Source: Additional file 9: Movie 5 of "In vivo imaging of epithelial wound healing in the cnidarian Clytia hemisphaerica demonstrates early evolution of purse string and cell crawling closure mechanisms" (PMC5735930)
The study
The authors wound the single layer of flat epithelial cells covering the exumbrella (upper surface of the bell) of 2–3 week old medusae, usually by gentle abrasion with a pulled glass pipette, and film the living, tricaine-relaxed animals to see how the gap is dealt with.

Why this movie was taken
It is the drug-treated case. The animal was kept in blebbistatin, an inhibitor of non-muscle myosin II, for 2 h before wounding and during mounting (5 μM according to the caption; the dilution given in the methods does not match this). A solvent-only (DMSO) control is a separate movie. Single panel, transmitted-light DIC, no fluorescent marker; cell outlines and nuclei can be seen, and the cells are roughly 50 μm across. Beneath them lie a basement membrane and transparent jelly (mesoglea). Frames 12–13 s apart, stated duration 25 min, no printed clock; filming begins some time after wounding. Scale bar 50 μm.

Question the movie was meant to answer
What do the cells around an epithelial wound do when non-muscle myosin II is inhibited, and what becomes of the gap?

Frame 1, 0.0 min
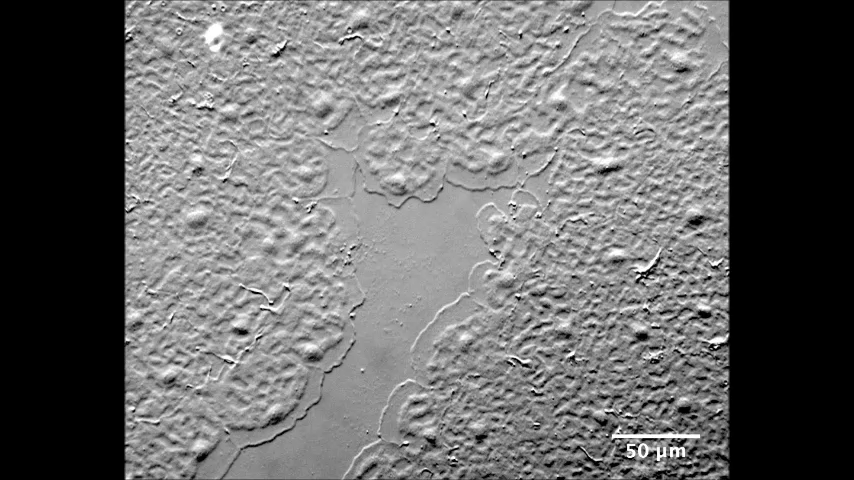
The exumbrella epithelium is a single layer of very flat cells on a basement membrane, with transparent, cell-free mesoglea beneath. Abrasion has stripped some cells away, leaving an irregular gap roughly 35–70 µm across that runs out of the field; the small specks on its floor are probably cell remnants on exposed matrix. A second bare area lies beyond the cells at the upper right.

Epithelia elsewhere close such gaps in two main ways: marginal cells crawl over the matrix on lamellipodia pushed out by actin polymerization, or an actomyosin cable around the margin contracts like a purse string. Crawling cells may also use myosin II to pull their bodies forward and retract their rears. Blebbistatin therefore asks which steps still work without that motor's force.

Marginal cells already carry thin, smooth lamellae, up to about 10–15 µm wide, ahead of their thicker, textured, nucleus-containing bodies, so protrusions are present despite the drug. Each cell bows outward on its own, giving a scalloped margin rather than the taut, smooth arc expected of a strong cable, though one frame cannot measure tension. The cells behind still form a continuous sheet. Whether the lamellae are advancing, and whether the bodies follow, remains to be seen.

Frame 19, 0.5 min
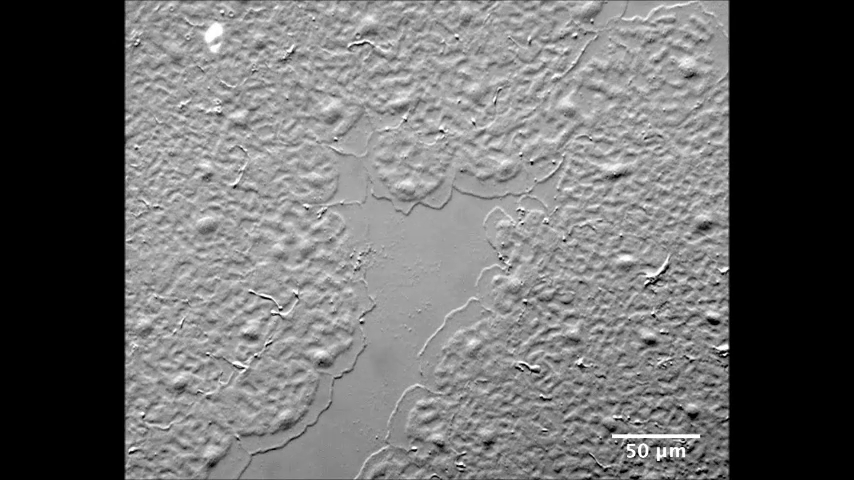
The epithelium holds nearly the same arrangement over this half minute. The cells, both wound margins and the specks on the exposed matrix all shift together by about 5–6 µm. This is the animal or its mount moving, not cells migrating: the left margin seems to move into the gap, but the right margin backs away by almost the same amount.

The lamellae keep roughly their width and scalloped outlines. Once the shared drift is removed, nuclei facing each other across most of the gap are only 0–0.5 µm closer; the pair nearest its head may have closed by a little over 1 µm, with cells on both sides gaining rather less than 1 µm on the floor specks. That would fit bodies already advancing, but it is near the measurement limit and one short interval cannot establish it. An edge crawling at a micrometre or two per minute would gain only about 1 µm here, so this does not show that blebbistatin has stopped crawling.

The margin also does not spring back, so the lamellae are probably held to the matrix well enough to resist whatever tension remains in the sheet.

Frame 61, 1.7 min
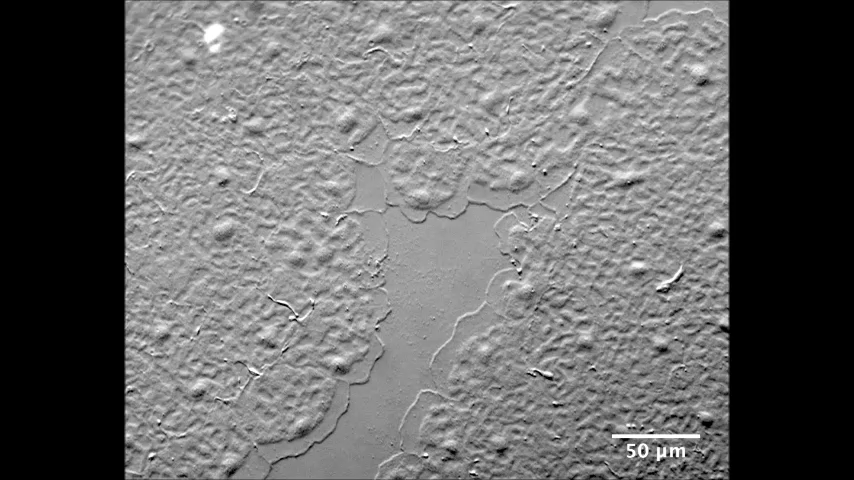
The marginal cells keep their lamellae spreading in blebbistatin, and at the head of the gap, cells from different sides have now met. A small lobe of the right-hand cell reaches the broad lamella of the cell above, largely closing the cleft between them and leaving a small bare pocket behind the contact. Further down the right margin, the notch between two neighbouring lamellae has also filled in, so part of the scalloped edge is now continuous.

The cell bodies are moving in as well. The whole preparation has drifted by about 8–10 µm, but against the floor specks the left-hand nuclei advance nearly 2 µm into the gap and those on the right up to 1.4 µm. Facing nuclei come 2–3 µm closer while cells within each sheet keep their spacing, and cells far behind the left margin advance as much as those beside it. This is movement of connected sheets over the matrix, not stretching of the front row alone. The right-hand lamellae meanwhile gain perhaps 1–2 µm on their own nuclei.

Local gap-filling, without straightening of the whole margin, fits actin-driven spreading better than a purse string. Whether the touching edges form junctions or simply overlap cannot be told here.

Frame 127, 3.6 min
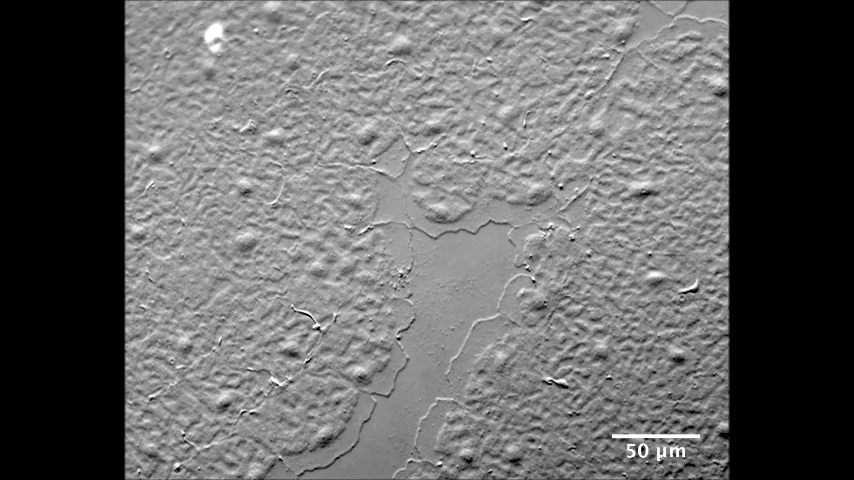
The marginal cells at the head of the gap are merging their separate fronts into one continuous leading edge, while the sheets on both sides move in over the matrix, still without normal myosin II activity. The deep notch between the two upper cells has filled by about 4 µm relative to their nuclei, and the cleft beside the right-hand lobe has narrowed to little more than a seam. The boundary between the upper lamellae has become faint, as if they now lie flat against or over each other.

With the 11–14 µm drift discounted, the upper and middle gap is roughly 4–6 µm narrower. Body advance accounts for most of this: facing nuclei come about 4–5 µm closer, with the left sheet gaining about 2–3 µm on the floor specks and the right 1–3 µm. Specks spread across the floor keep a common motion, and it changes abruptly at each margin. The cells are therefore sliding over the matrix; the jelly is not folding shut beneath them. Nuclei far behind the margin keep pace with the front row. The upper cell advances about 2 µm as well, and its lamella lengthens by a similar amount ahead of its nucleus.

The upper edge is straighter, but the notch filled forward and the side margins remain scalloped, so spreading, contact and sheet movement explain this better than cable tension.

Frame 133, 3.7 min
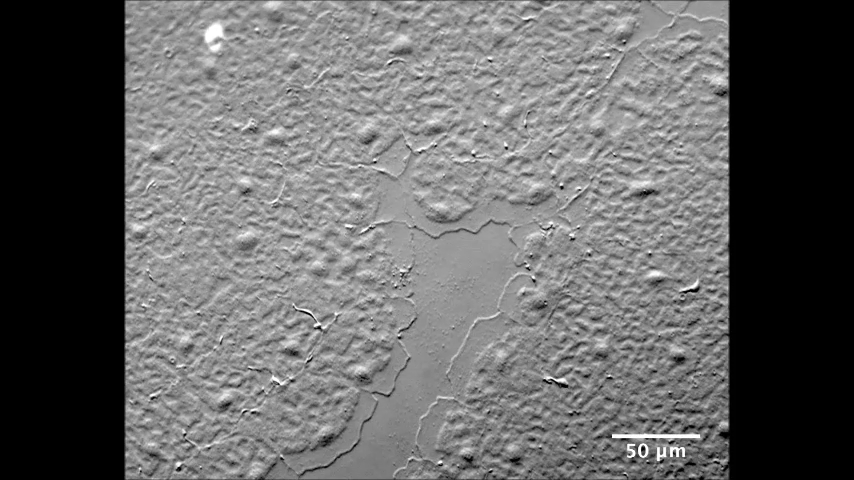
The marginal cells hold their arrangement over these few seconds: the joined front at the head of the gap and the scalloped side lamellae show no advance I can resolve. Once the shared drift of about half a micrometre is removed, facing nuclei are only about 0.2–0.4 µm closer, which is near the measurement limit. That is what a sheet still converging at its recent pace of about 2 µm/min would cover in one frame interval, so this does not mean that migration or spreading has stalled.

The fronts also do not snap back, and the contacts at the head of the gap stay closed. That fits lamellae that remain attached to the matrix while myosin II is inhibited, though it does not show whether the touching cells have formed junctions.

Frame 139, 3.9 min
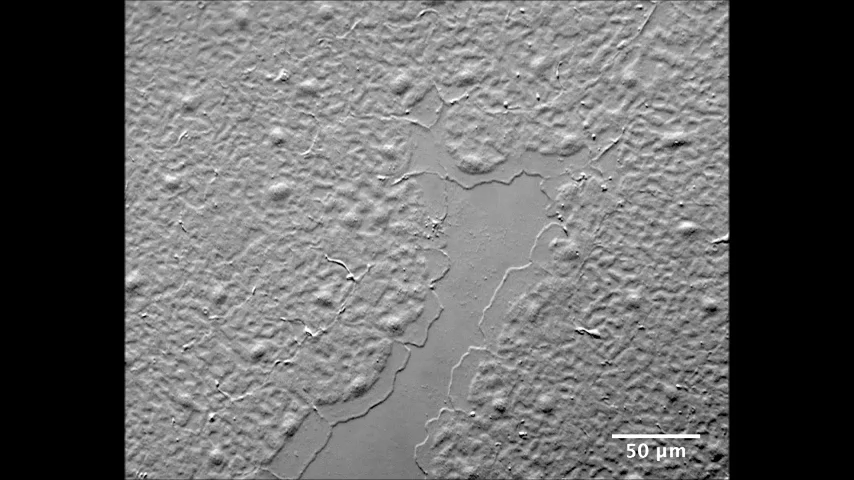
The epithelium keeps its arrangement over these few seconds, with no measurable closure. Nuclei, cell borders, both margins and the specks on the exposed matrix all jump together by about 34 µm within one 12–13 s interval. This is a recentring of the view or movement of the whole animal, not migration: it is far too fast for these lamellae, and the gap stays about 23 µm wide at its narrow middle. Spacing between cells is also nearly unchanged, so there is no sign of a bell contraction deforming the sheet.

The shift reveals more of the lower margin. There, a left-hand cell has a smooth lamella almost 20 µm wide, while the cell opposite has textured cytoplasm close to its scalloped edge. Marginal cells therefore differ in how far they have spread, but protrusion in blebbistatin is not confined to the head of the gap. The lower gap is still about 45 µm across, so much matrix remains to be covered.

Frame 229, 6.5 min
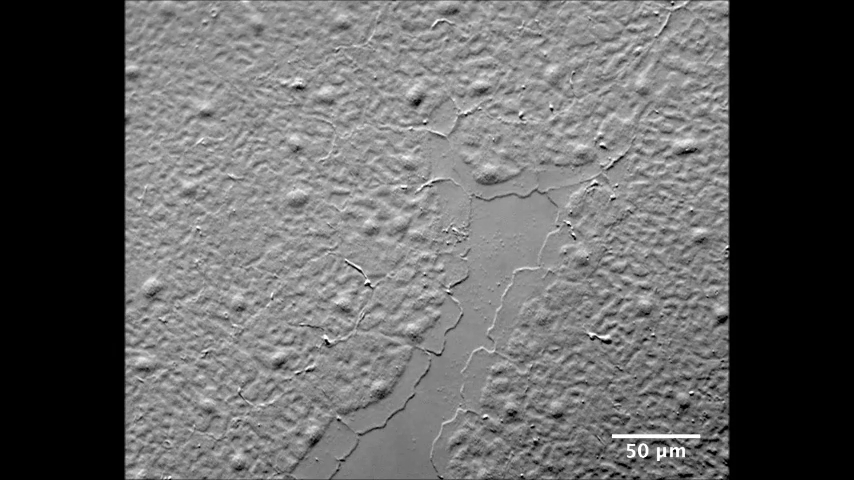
The marginal cells keep closing the gap in blebbistatin, with the tissue behind them moving in at a steady pace. The narrow middle falls from about 24 to 16–17 µm in 2.6 min, and the upper and lower parts also narrow by several micrometres. Near the head of the gap, lamellae spread further ahead of their nuclei, and the right-hand cell's lamella fills the notch beside its rounded lobe, so that its cleft with the cell above is now a thin seam.

Lower down, the broad left-hand lamella barely widens, yet facing nuclei come about 4–5 µm closer while spacing between most cells of each sheet hardly changes. Against the floor specks, the left sheet advances about 3 µm and the right 1–2 µm, and the upper cell moves down into the gap by about 2.5 µm. This continues the body advance seen in the first minutes. Since the specks between the margins keep a common motion, the cells are travelling over the matrix, and bending of the mesoglea cannot explain most of the convergence.

Spreading lamellae are probably towing the attached cells forward without full myosin II activity, unless cells further back crawl on their own. The lower margin remains scalloped, which still argues against a dominant purse string.

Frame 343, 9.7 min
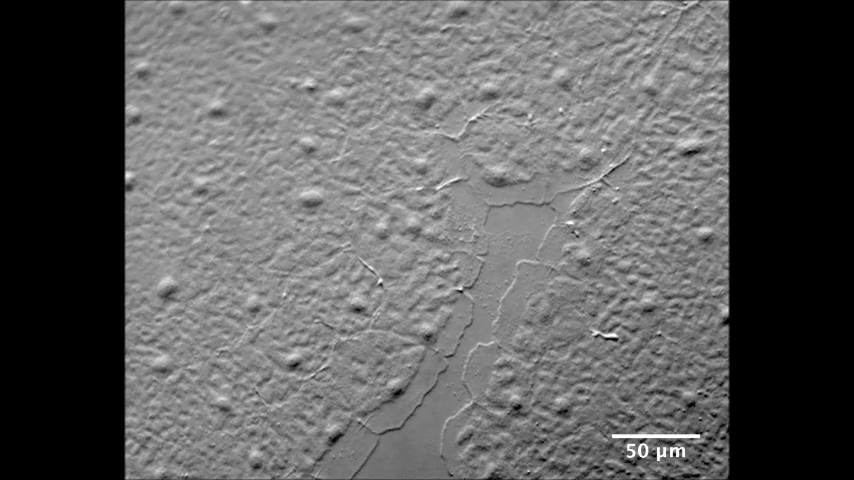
The wound keeps closing in blebbistatin, and much of this closure comes from the opposing sheets approaching each other. The narrow middle shrinks from 16–17 to about 10–12 µm, the head loses roughly 10 µm of width and the lower gap about 7 µm. Facing nuclei converge by about 4–6 µm, at a steady pace throughout. The left sheet shifts nearly as a block, including cells far behind the margin, while its broad lower lamella does not widen.

Against the specks on the floor of the gap, the left sheet advances about 3–4 µm and cells on the right up to about 3 µm, and the motion changes abruptly at the margins. The sheets are thus migrating across the matrix. Attached lamellae may be towing the connected cells, or cells further back may crawl too; nothing here distinguishes these.

Spreading also continues at the head, where the upper lamella gains about 3–4 µm on its nucleus and its front straightens, and the upper cell's body moves forward by about 2–3 µm. A raised cell border behind the left margin looks flatter, but that tissue has lost focus and the nuclei around it keep their spacing, so this does not show stretching. The side margins remain scalloped.

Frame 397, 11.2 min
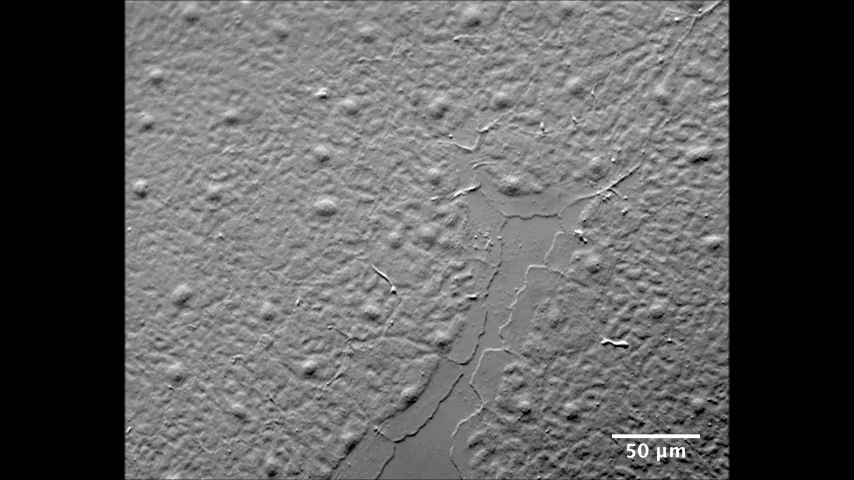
The wound keeps narrowing in blebbistatin, through two processes at once. Facing nuclei come about 2–3 µm closer while spacing within each sheet barely changes, so the opposing sheets are still converging. Locally, marginal cells fill a notch on the left margin: a bright knot that sat on the edge between two lamellae now lies some 6–8 µm behind a nearly smooth, continuous front, while moving almost in step with the cells around it. At roughly 4–5 µm/min, that is much faster than the neighbouring lamellae, which gain little on their nuclei. Lamellae probably spread sideways toward each other as well as forward, as actin-driven protrusion into a concave corner would.

The tightest point is now about 6–7 µm wide, and the head of the gap loses about 4 µm. Against the floor specks still visible in the lower gap, each sheet has advanced by roughly 1–1.5 µm, so both continue to move over the matrix; the return of the left tissue to better focus leaves their approach unchanged. The right margin remains scalloped, so the smoothing is local rather than purse-string-like.

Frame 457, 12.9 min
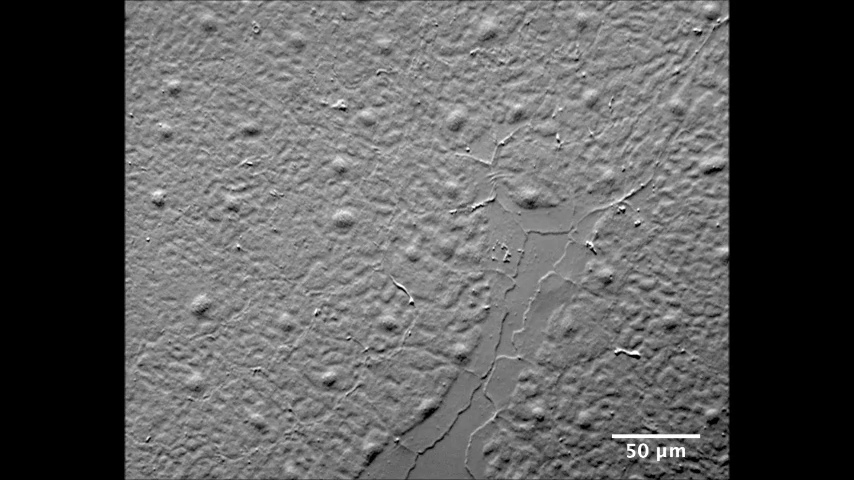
The opposing sheets have now brought their lamellae together across the narrow middle of the wound, without normal myosin II activity. The lower corner of a left-hand lamella and the rounded lamella facing it, 6–7 µm apart at 11.2 min, appear to touch by the end. This begins to separate the head of the gap from the still-open lower part, where about 30 µm remains.

Convergence did much of this: facing nuclei came about 2–3 µm closer, while both touching lamellae gained little on their own nuclei. Judged by the few floor specks that can still be followed, the right sheet supplied most of this step, moving roughly 2–3 µm over the matrix, though so few specks give a rough figure. Towing by attached lamellae and crawling of the cells behind them both remain plausible.

At the head, the upper cell's lamella advances about 2 µm past its nucleus and the front shortens by roughly 6–7 µm as the side margins approach. The step between two right-hand cells also smooths. That front is now nearly straight, so a weak residual cable is not excluded there, but lamellae spreading from both sides would do the same. Whether the new contact is a junction or an overlap cannot be resolved.

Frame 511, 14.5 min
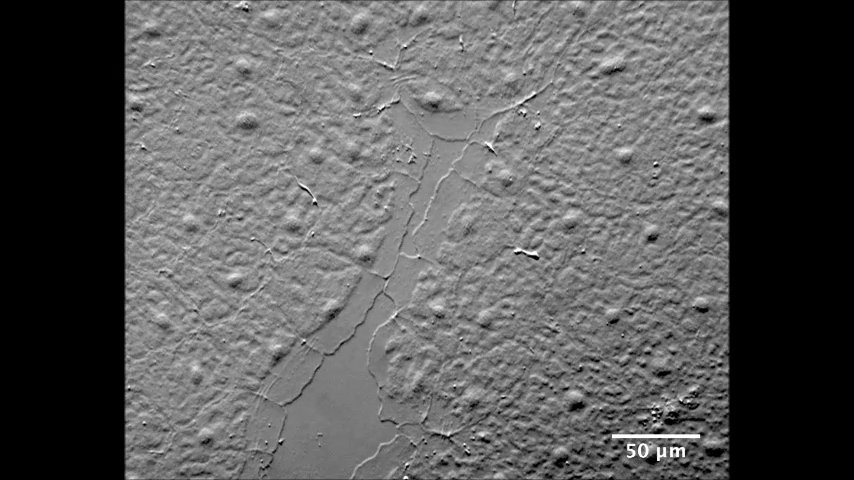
The marginal cells are consolidating the meeting they made across the narrow middle, still with myosin II inhibited. The touching lamellae now share a single seam, which has extended several micrometres down to the next left-hand cell, like the start of a zipper. It stays closed as the field is recentred, so the contact is more than a momentary touch, though junction and overlap remain indistinguishable.

Facing nuclei come only about 2 µm closer, and the side lamellae gain little on theirs, so convergence of the sheets still does most of the narrowing there. At the head, the upper cell's lamella advances about 2–3 µm past its nucleus, and its front, nearly straight before, now bows into the gap. That weakens the residual-cable idea and favours protrusion.

The newly revealed lower wound is about 50 µm wide with scalloped margins. Fine folds run through left-hand lamellae and radiate from a right-hand cell junction, perhaps marking local strain. Closure is therefore advancing from the narrow end while much matrix remains bare.

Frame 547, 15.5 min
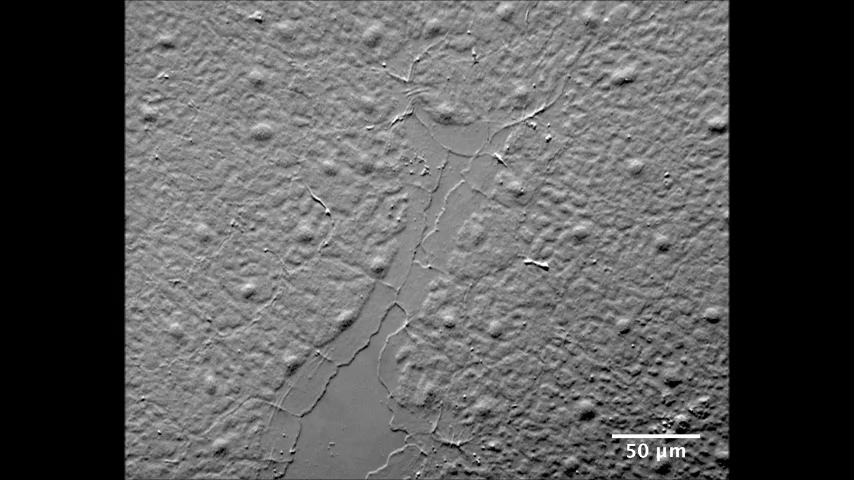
The marginal cells make a second contact just above the first, still in blebbistatin. A corner of the next right-hand lamella up, separated from the left margin by a slit at 14.5 min, now appears to touch it, enclosing a small triangle of bare matrix about 10 µm across between the two contacts. As at the first contact, the fronts meet where a lobe protrudes and skip the concave corner beside it; a purse string would draw the edge in more evenly. Higher up, the slit toward the head of the wound is still open, and the first contact lengthens little downward.

The sheets keep converging, but more slowly: with the 8–9 µm common drift discounted, facing nuclei approach by only about 1–2 µm. In the lower wound, the floor specks show that this is almost all movement of the left sheet, whose nuclei advance about 1–2 µm over the matrix while those on the right stay in place. The lower-left lamella's gain of perhaps 2–3 µm on the specks is thus largely carried by the cells behind it, with little local protrusion. About 50 µm remains open there.

Cells far behind the left margin move with it, as expected if the front tows a connected sheet or if those cells also crawl.

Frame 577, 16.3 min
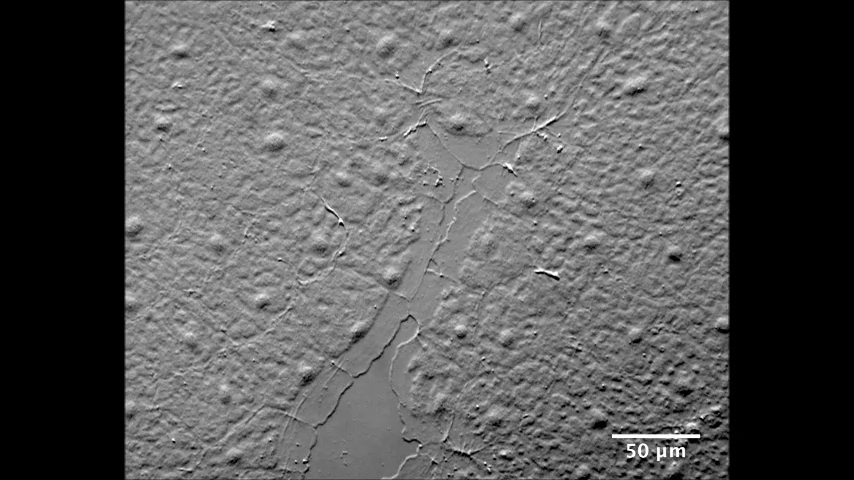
The marginal cells extend the new contact in blebbistatin. The seam between the left margin and the upper right-hand lamella lengthens by several micrometres toward the head, and the small bare triangle left between it and the middle contact shrinks to perhaps 7–8 µm across as the lamellae around it creep in. Nearer the head, the slit is narrower but still open, so closure is zipping along from the points of contact.

Once the roughly 8–9 µm common drift is subtracted, facing nuclei converge by about 1–1.5 µm, and nuclei in the right sheet keep their spacing. In the lower wound, the left-hand nuclei gain about 1 µm on the floor specks while those on the right stay in place, so the left sheet is still moving over the matrix. The corners of the left-hand lamellae advance perhaps a little more than their nuclei.

At the head, the upper cell's front gains perhaps 1–2 µm on its nucleus, and the opening between it and the two side cells shrinks. Lamellae approaching from three sides would produce this without a contracting ring. The seam across the middle looks fainter, perhaps because the apposed edges are flattening against or over one another.

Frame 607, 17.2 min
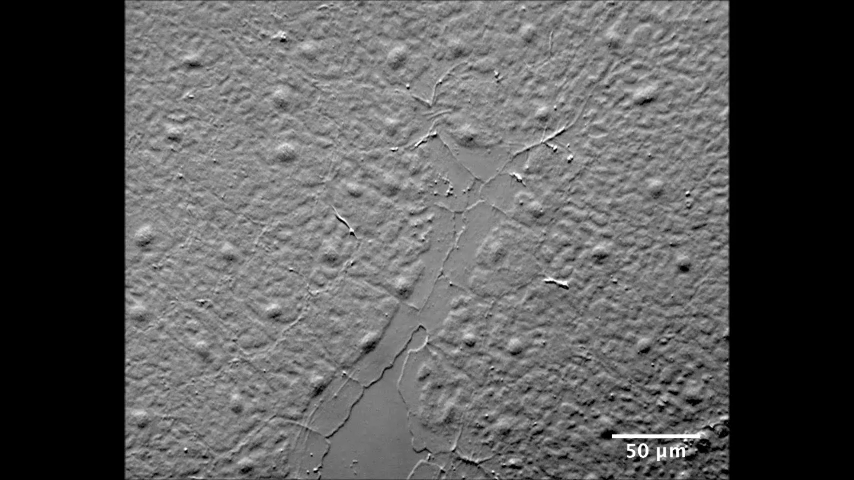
The marginal cells have closed most of the head of the wound in blebbistatin. Lamellae from the upper cell and both side cells crowd in on the opening that still separated them at 16.3 min, and the upper cell's front, previously a broad edge, narrows almost to a point between its neighbours. Below this, the slit has become a single seam along its lower half, while its upper part remains as a thin strip of matrix up to about 4 µm wide beneath the upper cell's tip. The small bare triangle above the middle contact shrinks to about 3 µm.

With about 7–8 µm of common drift removed, facing nuclei converge by only about 1 µm. The last few micrometres were therefore probably covered mainly by spreading lamellae, helped by slight convergence, as an actin-driven process would allow. No ring of cells visibly contracts: the small triangle fills from its corners and the slit closes along its length.

The lower wound hardly narrows, remaining about 30 µm wide partway down. Closure is fastest where opposing fronts are already close. Whether the seams are true junctions or overlaps remains unresolved.

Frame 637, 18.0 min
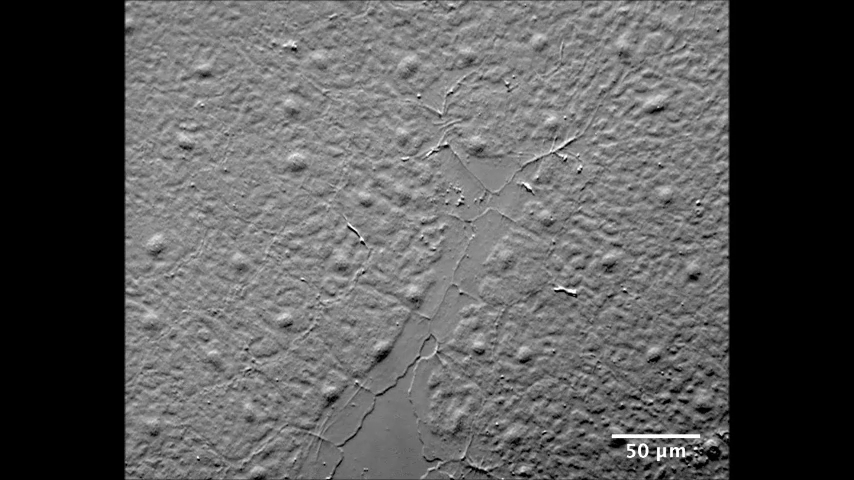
The marginal cells have closed another stretch of the wound below the middle contact, leaving a small patch of matrix uncovered behind them. At 17.2 min the upper tip of the lower gap was an open notch. The right-hand lamella below it has now met the left-hand margin, turning the notch into a closed pocket about 8 µm wide and 14 µm long. The new contact may be overlap rather than a junction.

Higher up, the same cells finish what they had begun: the small triangle above the middle contact disappears, and the strip of matrix under the upper cell's pointed front shrinks to a tiny patch. Small openings therefore can be filled without normal myosin II activity, the triangle having vanished within about 2.5 min of being enclosed.

Beyond the shared 7–8 µm drift, facing nuclei converge by only about 0.5–1 µm and the wider lower gap loses perhaps 2–3 µm, so lamellar spreading probably did most of this, with slight convergence. Skipping over a concave corner fits locally protruding lobes that meet wherever they are closest; a purse string would draw the margin in more evenly.

